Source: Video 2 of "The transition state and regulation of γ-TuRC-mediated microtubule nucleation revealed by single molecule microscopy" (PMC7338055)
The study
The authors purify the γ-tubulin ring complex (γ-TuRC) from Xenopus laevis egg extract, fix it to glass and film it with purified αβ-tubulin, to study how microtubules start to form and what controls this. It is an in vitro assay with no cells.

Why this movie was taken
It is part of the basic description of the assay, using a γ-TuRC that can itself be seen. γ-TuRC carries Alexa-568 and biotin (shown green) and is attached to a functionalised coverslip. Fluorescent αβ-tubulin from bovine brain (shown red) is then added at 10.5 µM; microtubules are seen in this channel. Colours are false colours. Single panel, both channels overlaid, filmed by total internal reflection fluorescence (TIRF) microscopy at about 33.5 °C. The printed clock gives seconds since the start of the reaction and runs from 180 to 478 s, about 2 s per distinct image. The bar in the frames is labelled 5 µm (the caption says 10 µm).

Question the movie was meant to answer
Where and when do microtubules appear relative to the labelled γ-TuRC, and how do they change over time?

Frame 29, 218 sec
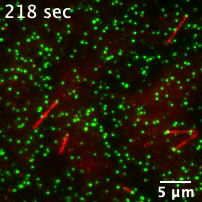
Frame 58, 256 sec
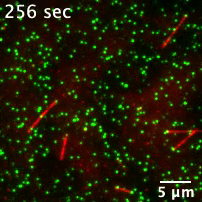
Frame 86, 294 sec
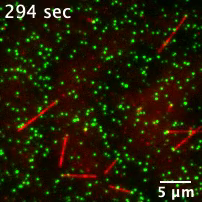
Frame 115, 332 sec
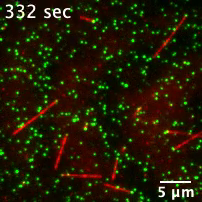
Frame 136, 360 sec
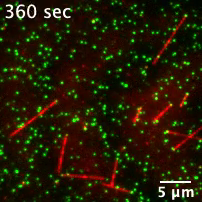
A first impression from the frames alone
Tubulin signal sits on some γ-TuRCs for tens of seconds longer than the later microtubule length accounts for. Seen: each complex holds a tubulin spot long before a clear microtubule shows. Back-extrapolating at about 1.7-1.9 µm/min puts the start of growth near 255 s for the left-of-centre one (about 6 µm at 466 s), near 285 s for the right-of-centre one (about 2.4 µm at 360 s) and near 400 s for the far lower-left one (about 2 µm at 474 s). These starts fall roughly 35-85 s after the first tubulin signal. Inference: a small tubulin assembly may persist on γ-TuRC before elongation is released, a visible nucleation intermediate. Slow early growth, or an upright microtubule with a truncated visible length or a below-average rate, would give the same lag.

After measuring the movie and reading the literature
Early tubulin spot: an upright growing microtubule
Three nucleating rings hold a tubulin spot for tens of seconds before a clear filament shows; in the best-resolved one of the three, the spot is the foot of a growing microtubule swinging about its anchor, so no paused seed is needed to explain it.

The decisive tests, multi-angle or epifluorescence imaging and calibrated intensity from time zero, cannot be run on this movie. What follows rests on three sites.

A γ-TuRC fixed to glass can send a new microtubule upwards. TIRF lights only a thin layer, so such a filament looks like a dot until it tips over. Are the three lingering dots this, or small tubulin assemblies awaiting release?

The dots are real at 3 of 3 sites after removing green bleed-through. Signal rises by about 200-210 s left of centre, 240-250 s right of centre and 310-320 s at lower left.

At 1 of 3, left of centre, the dot is a pivoting microtubule. From about 294 s a faint stub points down, disappears, then points up-left, up and up-right. It was detected in 25 of 126 images across five of eight sectors (resultant 0.41), against 109 of 109 and 1.00 for each of two flat microtubules. Dim filaments several micrometres long flash from it near 368-388 s, before a 6 µm microtubule lies down at about 466 s. Growth from first signal needs about 1.4 µm/min; other microtubules gave 0.99-1.99, so no lag is needed. Before 290 s nothing resolves whether it paused.

At lower left, a stub shifts, vanishes and once becomes a longer curved filament, by eye. The automated direction test did not confirm this (resultant 0.95), but a neighbouring spot confounds it.

Right of centre is undecided. Its own rate extrapolates to 271 s (243-286), 25-30 s after first signal, and its length hovers near 1 µm from 274 to 312 s. Its direction is constant in 43 of 45 images and neighbours crowd it. Slow early elongation and tilt both fit; a filament near 1 µm is past nucleation.

Brightness, uncalibrated, also argues against a nucleus of about four dimers: the left dot has roughly half to four-fifths the signal of established microtubule bases.

In Video 1, 3 of 4 hand-picked sites show similar short-lived dots. Against simple dating, four microtubules here extrapolate to starts 21-164 s before they were seen, so extrapolation errs both ways, mine included.

The source paper's supplement counts the left and right sites as nucleated by 330 s. A human γTuRC paper already reports anchored microtubules that grew out of the TIRF field and later aligned with the surface. The observation is partly right; the intermediate is unsupported, though not excluded at every site; the explanation at the clearest site is known. The remainder is a caution about dating nucleation from average growth speed.

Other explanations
1. Paused nucleation intermediate. For: Rc (1 of 3) has a nominal 25-30 s lag, a stable direction and an apparent 1 µm plateau; L before 290 s is unresolved. Against: L needs no lag; L's spot is roughly half lattice brightness or more; Rc's interval almost reaches zero and Rc is already about 0.6-1 µm long. About 5-8%.
2. Slow or uneven early elongation of a short, nearly flat microtubule. For: Rc's plateau and stable direction. Against: a tilted tip would look the same. About 40% for Rc, 15% for LL, low for L.
3. Bleed-through or compression. Against: red steps up without a matching green step after subtraction. Under 3%.
4. A separate microtubule landing from solution on L. Against: filaments attached to the same complex were seen earlier. A red spot beside L from about 410 s is unexplained. About 4%.
5. Crowding at Rc: several complexes within about 1 µm distort base position, crosstalk and early length; contributes, size not measured.

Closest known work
Nearest, opened by keyword: PMC7280788. Human γTuRC, similar TIRF assay: "in rare cases" microtubules first grew out of the TIRF field and later, still anchored, aligned with the surface (its Figure S2B, cited in text, not viewed). Same: L's behaviour. Different: human complex. Left over here: only a worked example that this can create a false lag when an average rate is used. PMC7338055 (source, opened): infers a transition state of about four dimers from kinetics. PMC9859039, PMC10940162, PMC8789826, PMC11099078: titles and openings only.

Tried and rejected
A first length run returned nothing and a first rate fit crashed; both redone. LL was first measured 2 px off its base, then corrected; its direction test was set aside because a neighbouring spot lies in the favoured direction, though it came out against swinging. Zero-length times for R2, V, R3 and S2 fall about 29, 21, 164 and 71 s before first red signal, the opposite sign to Rc. This shows that extrapolation is unreliable in both directions, which also weakens my use of it for L and Rc. Rates for A_left, B and S2 come from partly pivoting or edge-limited traces. The literature search covered PMC titles and abstracts only.

